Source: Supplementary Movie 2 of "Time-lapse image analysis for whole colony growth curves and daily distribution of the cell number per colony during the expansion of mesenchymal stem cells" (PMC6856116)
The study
The authors take primary synovial mesenchymal stem cells from the knees of human donors with osteoarthritis, film them in culture, and test software that recognises living cells, separates them from debris and counts cells per colony.

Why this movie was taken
It illustrates the software's colony labelling. Collagenase-digested nucleated synovial cells were plated at 20 cells/cm2 in 6-well plates. Imaging is phase contrast, with no fluorescent marker. Colours and numbers, where present, are software overlays that identify individual colonies, not biological signals. A colony is labelled once it meets a four-cell criterion (at least 4 cells within a 320 µm diameter). It is a single panel with a stepped outer edge. The methods give one image every 6 h for 14 days, but the file has more distinct frames than that implies, so the frame interval is uncertain. The first frame is marked 0d; scale bar 500 µm. File order and caption point to Movie 2, but the two frames seen show no obvious colour overlay, so confusion with the unlabelled Movie 1 cannot be excluded.

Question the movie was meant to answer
How do cell number, arrangement and any software-assigned colony labels change across the field over time?

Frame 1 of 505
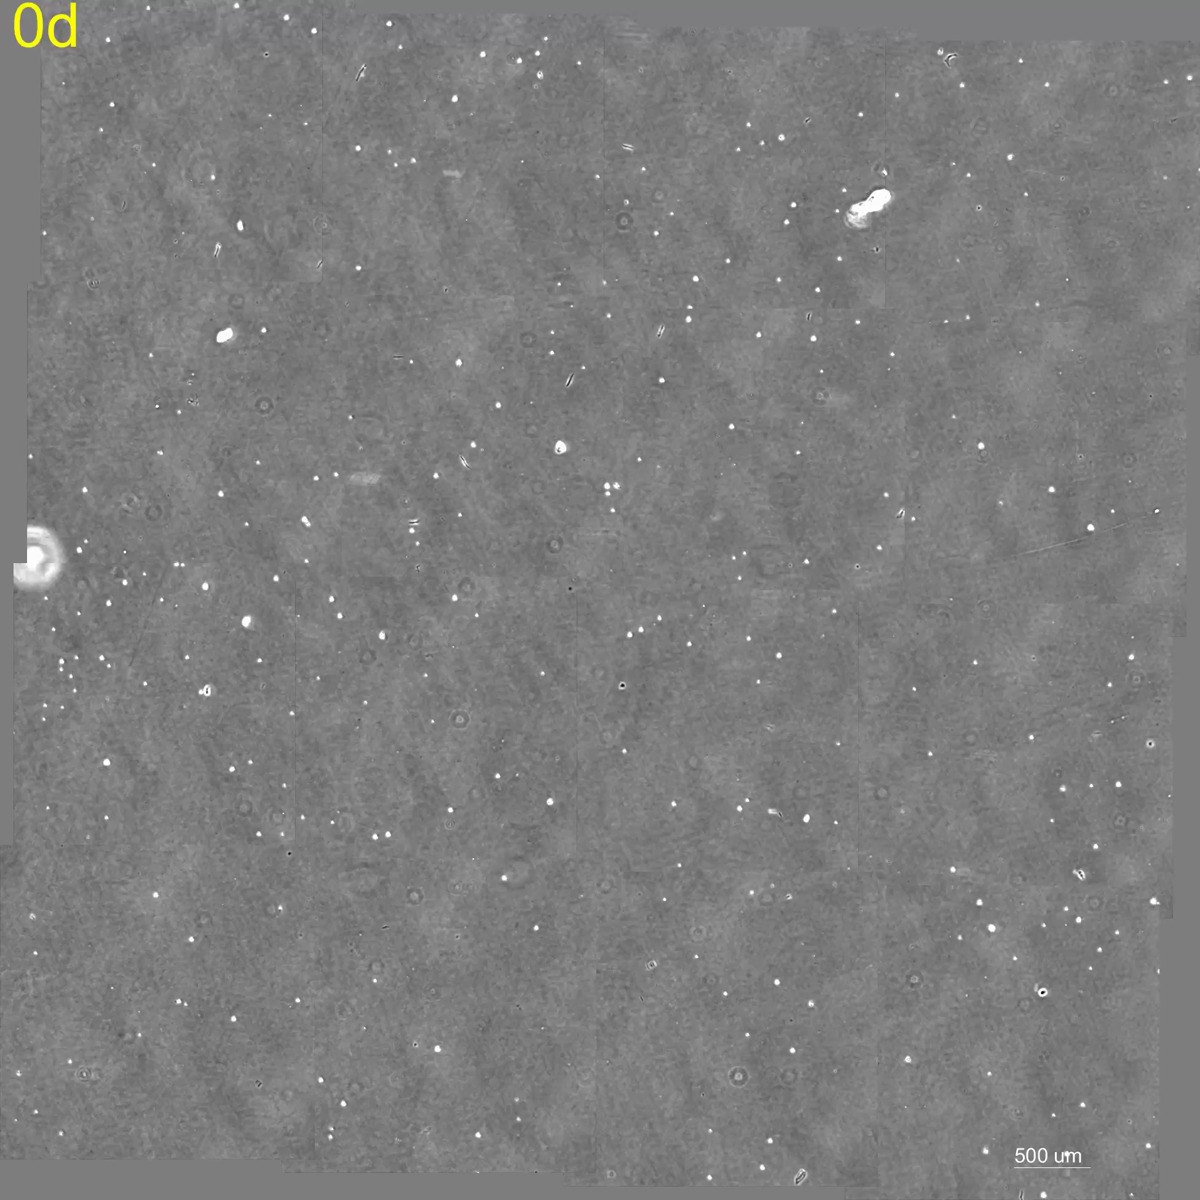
This culture holds primary synovial mesenchymal stem cells among other nucleated cells that collagenase freed from the knee synovium of a donor with osteoarthritis. In other cultures, the stromal cells settle, bind the plastic through integrins, spread into spindle shapes, migrate and divide. Blood cells and dying cells mostly fail to attach. Plating them this sparsely should let single founders build separate clonal colonies, although cells that migrate can blur those boundaries. The movie asks which cells become founders, when they start dividing and how the colonies expand, with four cells within 320 µm as the software's threshold for a colony.

At 0d the population is at its starting point: scattered, compact, phase-bright bodies with no clear spread spindle cells and no recognisable colony. Rounding is expected soon after digestion, before adhesion and the actin cytoskeleton flatten a cell. The field covers roughly 0.6 cm², so the plating density predicts only about a dozen nucleated cells, yet there are hundreds of bright particles. Most are therefore probably debris, red cells or dead cells, and the few large bright masses may be undigested tissue or aggregates. One tight group of four particles carries no label, and proximity alone cannot show that they are living sisters. Spreading and division will have to reveal the true founders.

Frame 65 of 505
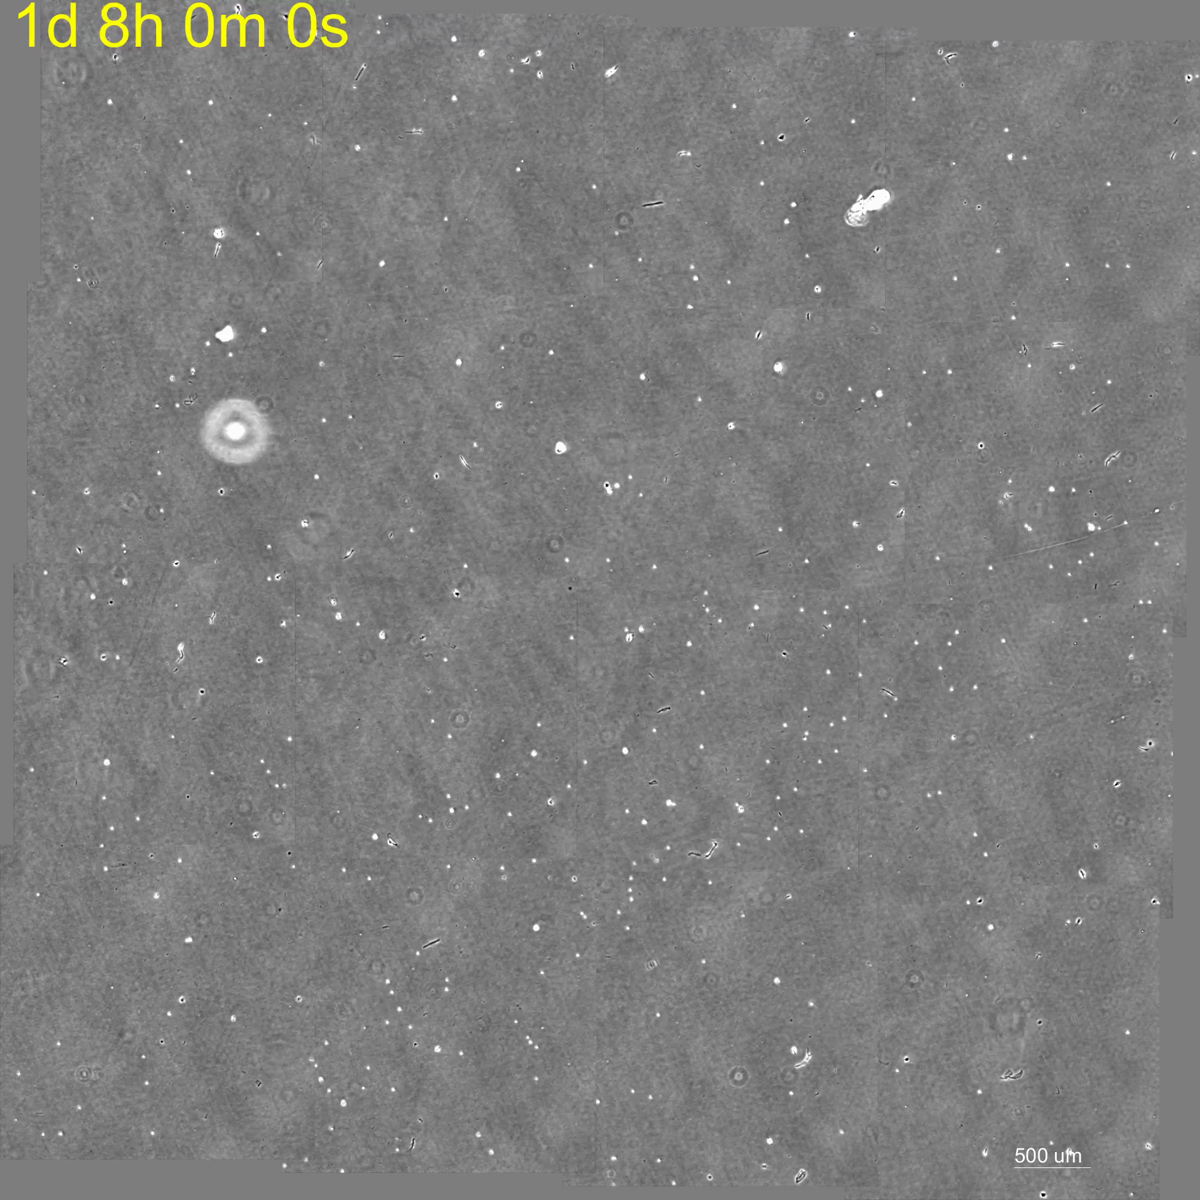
A very few cells are settling and spreading, but the culture is still in its lag phase, with no sign of proliferation. The clearest case lies in the lower half: a compact round body at 14.5h has become irregular by about 1d 0.5h and is now a bent cell with fine processes, which fits integrin adhesion followed by actin-driven protrusion. Several short-tailed or straight slivers that appear within the first 5.5h keep the same outline and place to the end of this interval, so they are more likely debris than spreading cells.

Most particles remain compact, and many have shifted or been replaced. Bright particles rise from about 290 to about 500 by 7.5-14.5h and then start to fall, which fits settling and drift rather than division. In the tight group of four, one particle has gone, two now touch and one of these has flattened enough to show a dark centre, so at least part of the group may be living. The large masses show no clear outgrowing cells. No colony or label is visible. In other primary cultures, freshly digested cells often need a day or more to repair their surface and re-enter the cell cycle, so this delay is expected. The movie's clock puts frames 30 min apart, not 6 h.

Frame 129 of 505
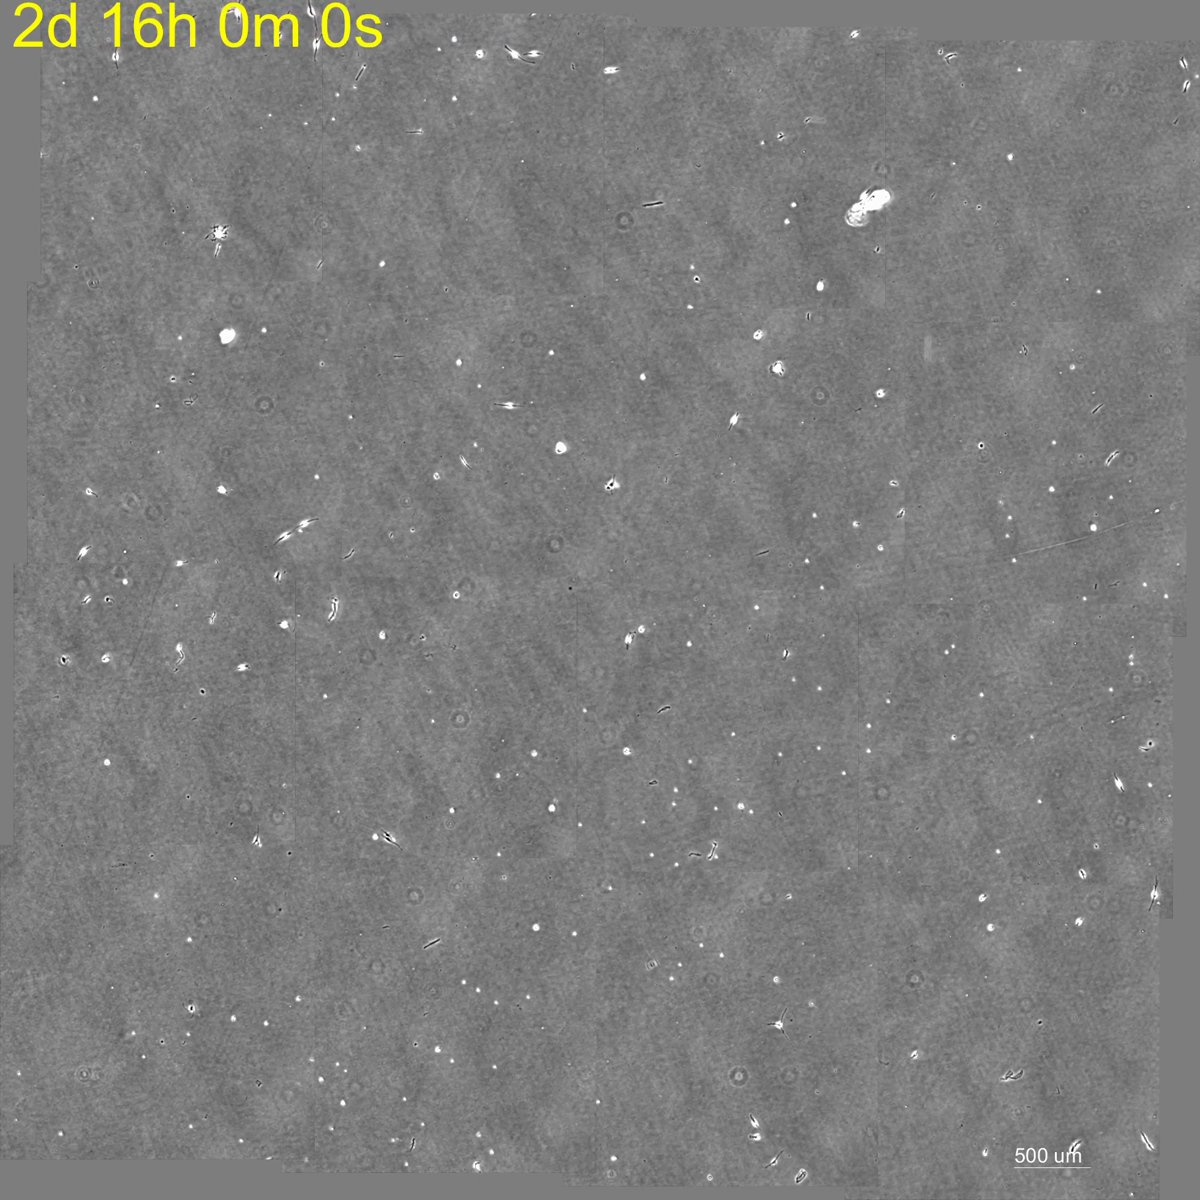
The culture is leaving its lag phase: attached stromal cells are polarising, and the first founders divide. Scattered compact bodies have become bright spindles, as expected when integrin adhesions let actin pull a cell out along one axis. Left of the field's centre, one spindle draws in at about 2d 4.5h-6h and by about 2d 9h is two bodies end to end, which then move apart along the mother's long axis. Just below it, a second spindle rounds into a bright ball at about 2d 6.5h and has split into two closely apposed cells about two hours later. Mitotic rounding followed by two bodies in the same place makes both divisions, not cells crawling in. A neighbour above them elongates, then rounds by 2d 14.5h and is still round at 2d 16h, probably for mitosis, although losing its grip would look similar.

The tight group near the centre has put out short processes since about 2d, and the small aggregate at upper left has grown spiky edges, so cells in both are spreading. Several adjacent cells in one group would not make a single-founder clone. No labelled colony is present. Meanwhile bright particles fall from about 430 to 275, supporting the view that most were unattached debris or non-adherent cells, so the true founders are few even as living cells increase.

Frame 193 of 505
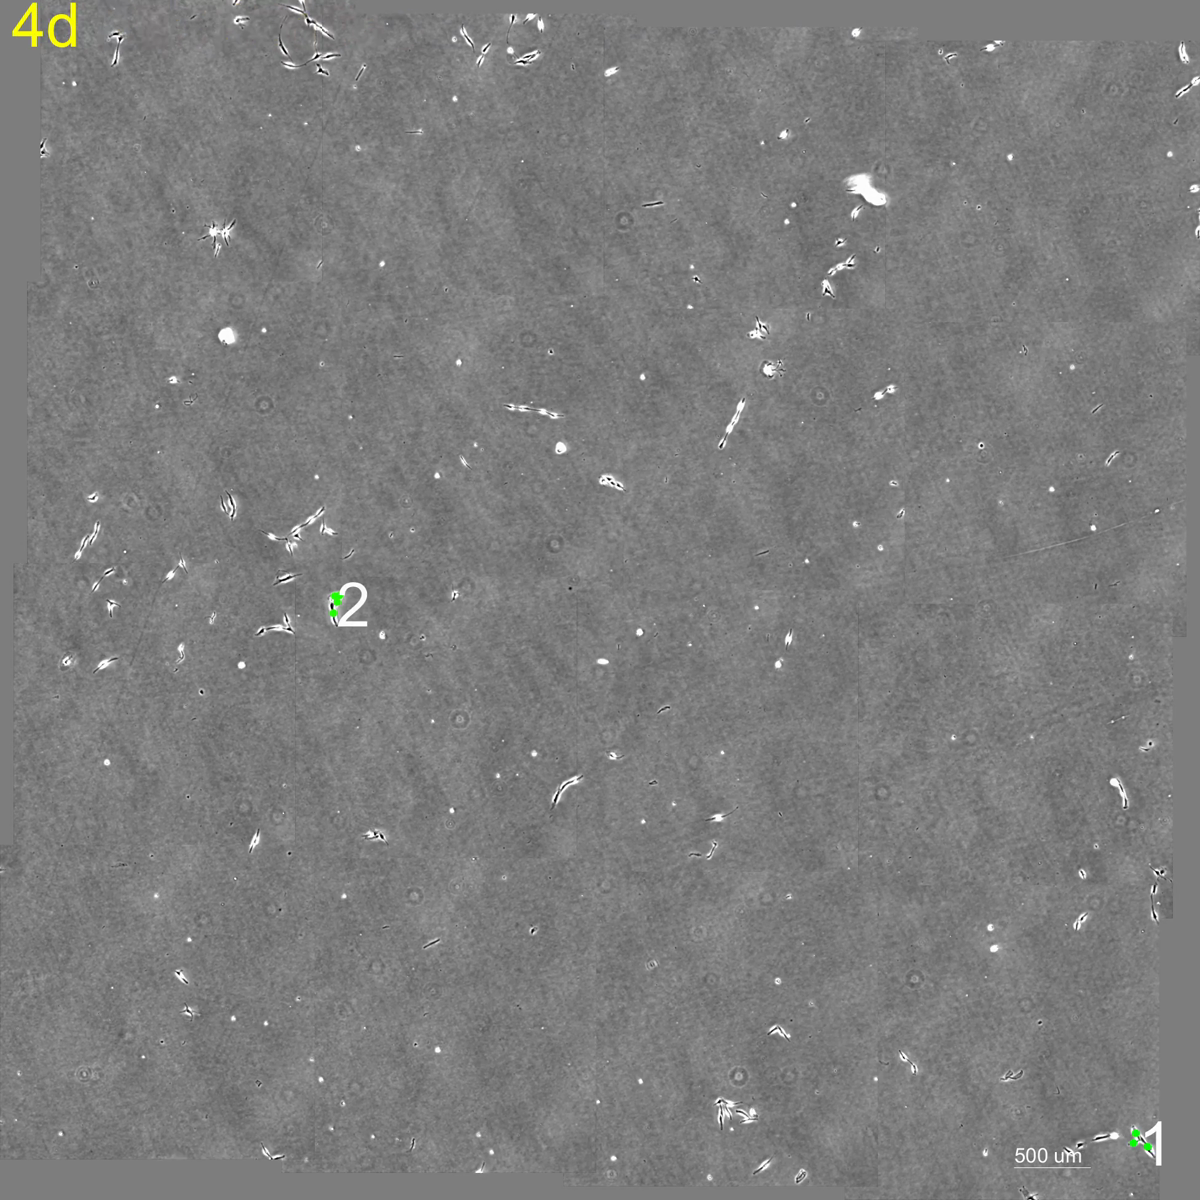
The culture has entered clonal expansion: several founders divide twice, and their daughters mostly stay together. The spindle just above the central round body rounds at about 2d 23.5h, is two bodies end to end by 3d 1h, and both daughters round and divide at 3d 20.5h-22.5h, giving a chain of four by 4d. The spindle to its right runs a few hours ahead, with two bodies by 2d 19.5h, a daughter rounding at 3d 14h and a chain of about four before 4d. Both give roughly 18-23 h between divisions. End-to-end daughters fit the mitotic spindle aligning with the mother cell's long axis, followed by respreading along the same line. The tight group near the centre has become a compact clump of several spread cells.

The spiky aggregate at upper left has separated into two rayed cells, whereas the smooth round body below it is almost unchanged. At upper right, elongated cells emerge beside the large bright aggregate from about 3d 7h; it later swings round and leaves two spindles behind. Below it, one round cell gives two by 3d 7h and a chain of about four by 3d 18h, so two sources of cells lie side by side there. Unattached specks keep thinning out.

Colony 1 is labelled by 3d 11.5h, loses its markers for a while and regains them, and colony 2 is labelled by 3d 22.5h, settling that this is the labelled movie. Other multicellular groups remain unlabelled, so labels lag behind visible growth, probably because the software misses touching cells.

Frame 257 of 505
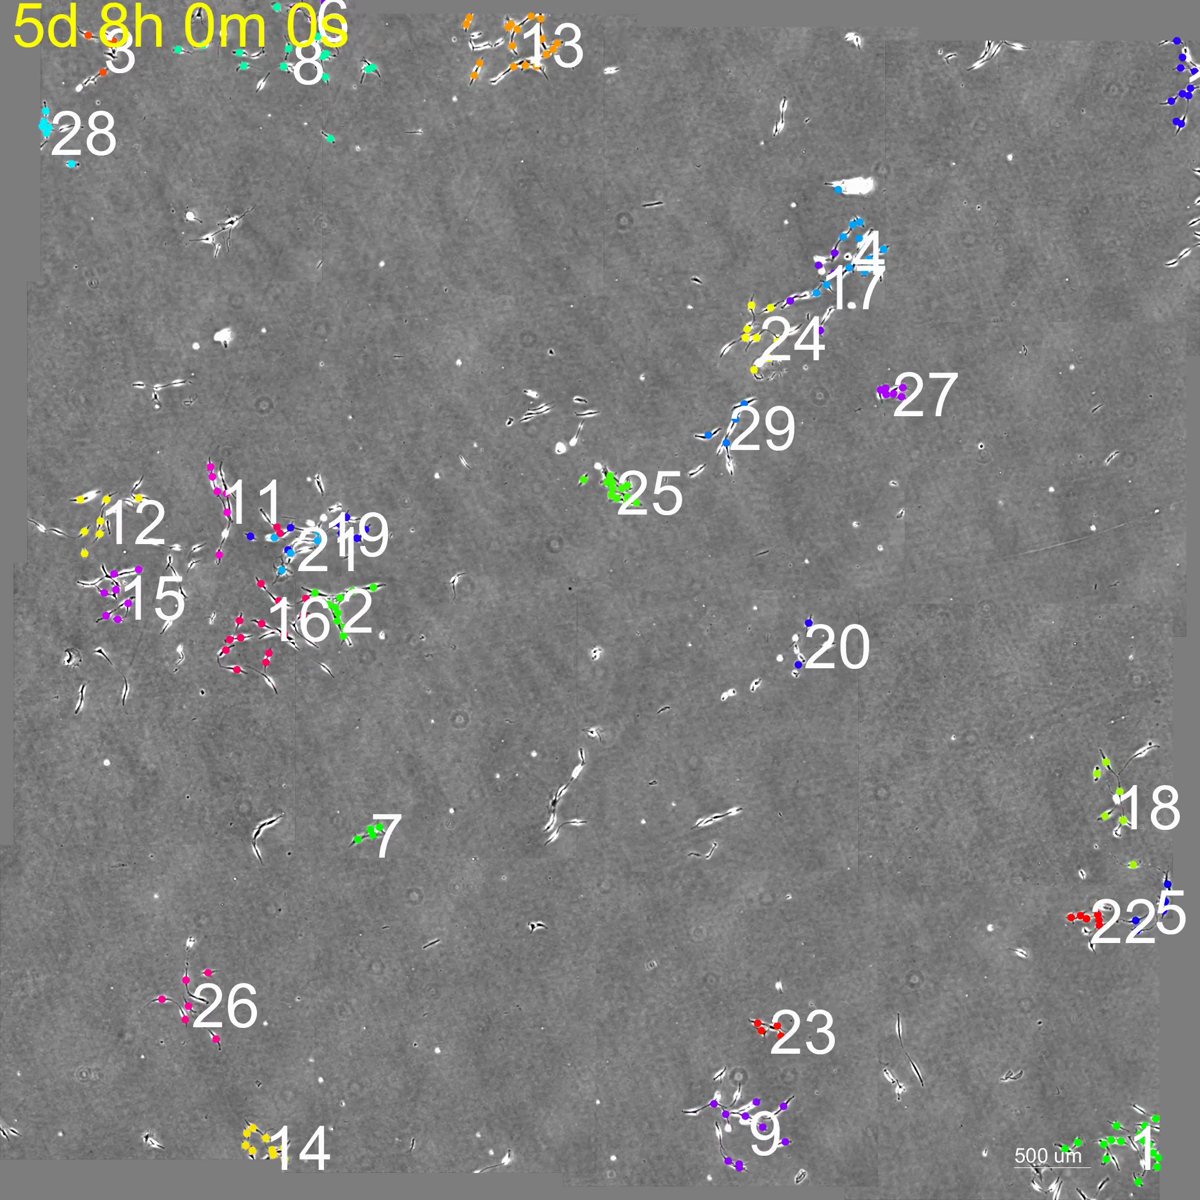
The stromal cells are now proliferating across most of the field, but they crawl apart as they divide, so chains of daughters open into loose colonies. The chain beside the central round body has scattered into several separate spindles, and the one to its right has branched into colony 29. Spreading probably reflects weak cell-cell adhesion and actin-driven migration.

Labels rise from 2 to 29 in 32 h, mostly because small groups cross the four-cell threshold, not because cells multiplied fifteenfold. Clones differ: colony 7 barely changes after labelling, a spindle beside it has only now become a bent pair, and colony 16 has grown considerably. Some of colony 16's gain may be neighbours absorbed, since its cells intermingle with colonies 19 and 21, so clonality is doubtful there.

Twenty-nine groups exceed the dozen cells predicted from plating density, so my "few founders" needs revising; aggregates or migrating sisters may have seeded several labels.

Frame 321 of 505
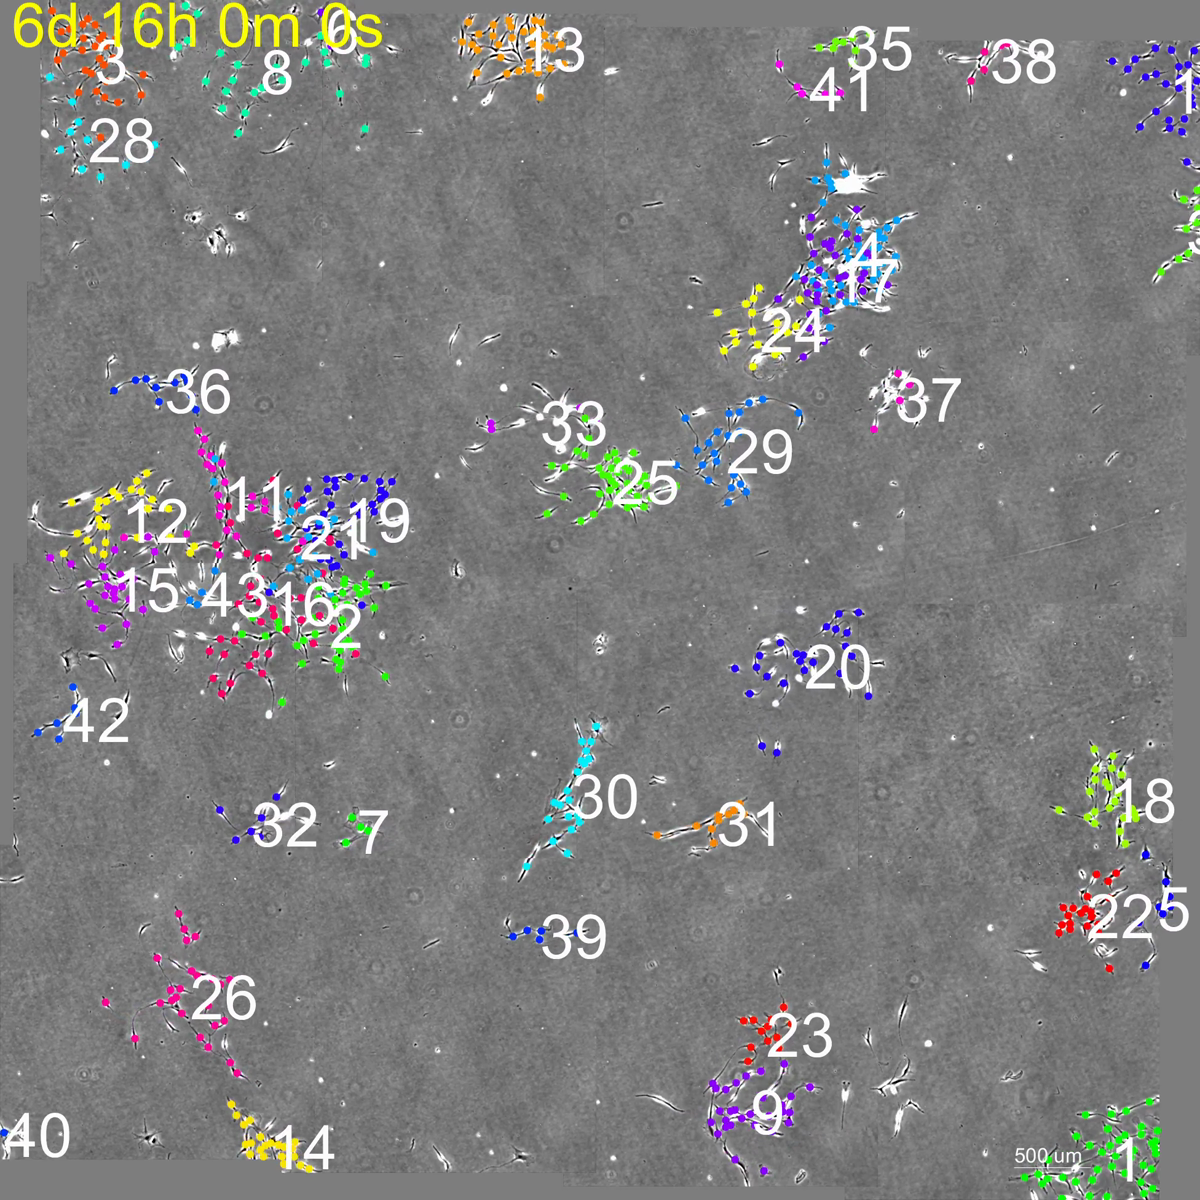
The stromal cells have moved from founding colonies to enlarging them, with proliferation now outpacing dispersal in the best clones. Colony 20 goes from about nine bodies, only two of them marked, to nearly thirty, 22 of them marked, in 32 h. That would mean a doubling time near 20 h if no cells migrated in. Across the field, marked cells rise from about 200 to 700, partly because the software picks up cells it had missed. Colony 25, which stands where the tight group lay, stays a clump until nearly 6d, then its cells multiply and crawl outward. Colony 30 instead lengthens as an aligned stream, probably because neighbouring spindles orient along one another. Colony 7 stays at about four cells, so clones differ strongly; slow cycling, arrest or cell loss could all explain it.

On the left, colonies 2, 11, 16, 19 and 21 interpenetrate into one network without an obvious boundary, consistent with weak contact inhibition of movement, so labels there no longer stand for clones. Labels reach 43, but 37 merely replaces 27 on the same group, so numbers overstate new colonies. The large bright aggregate above colony 4 is now ringed by spread cells, which continues its outgrowth.

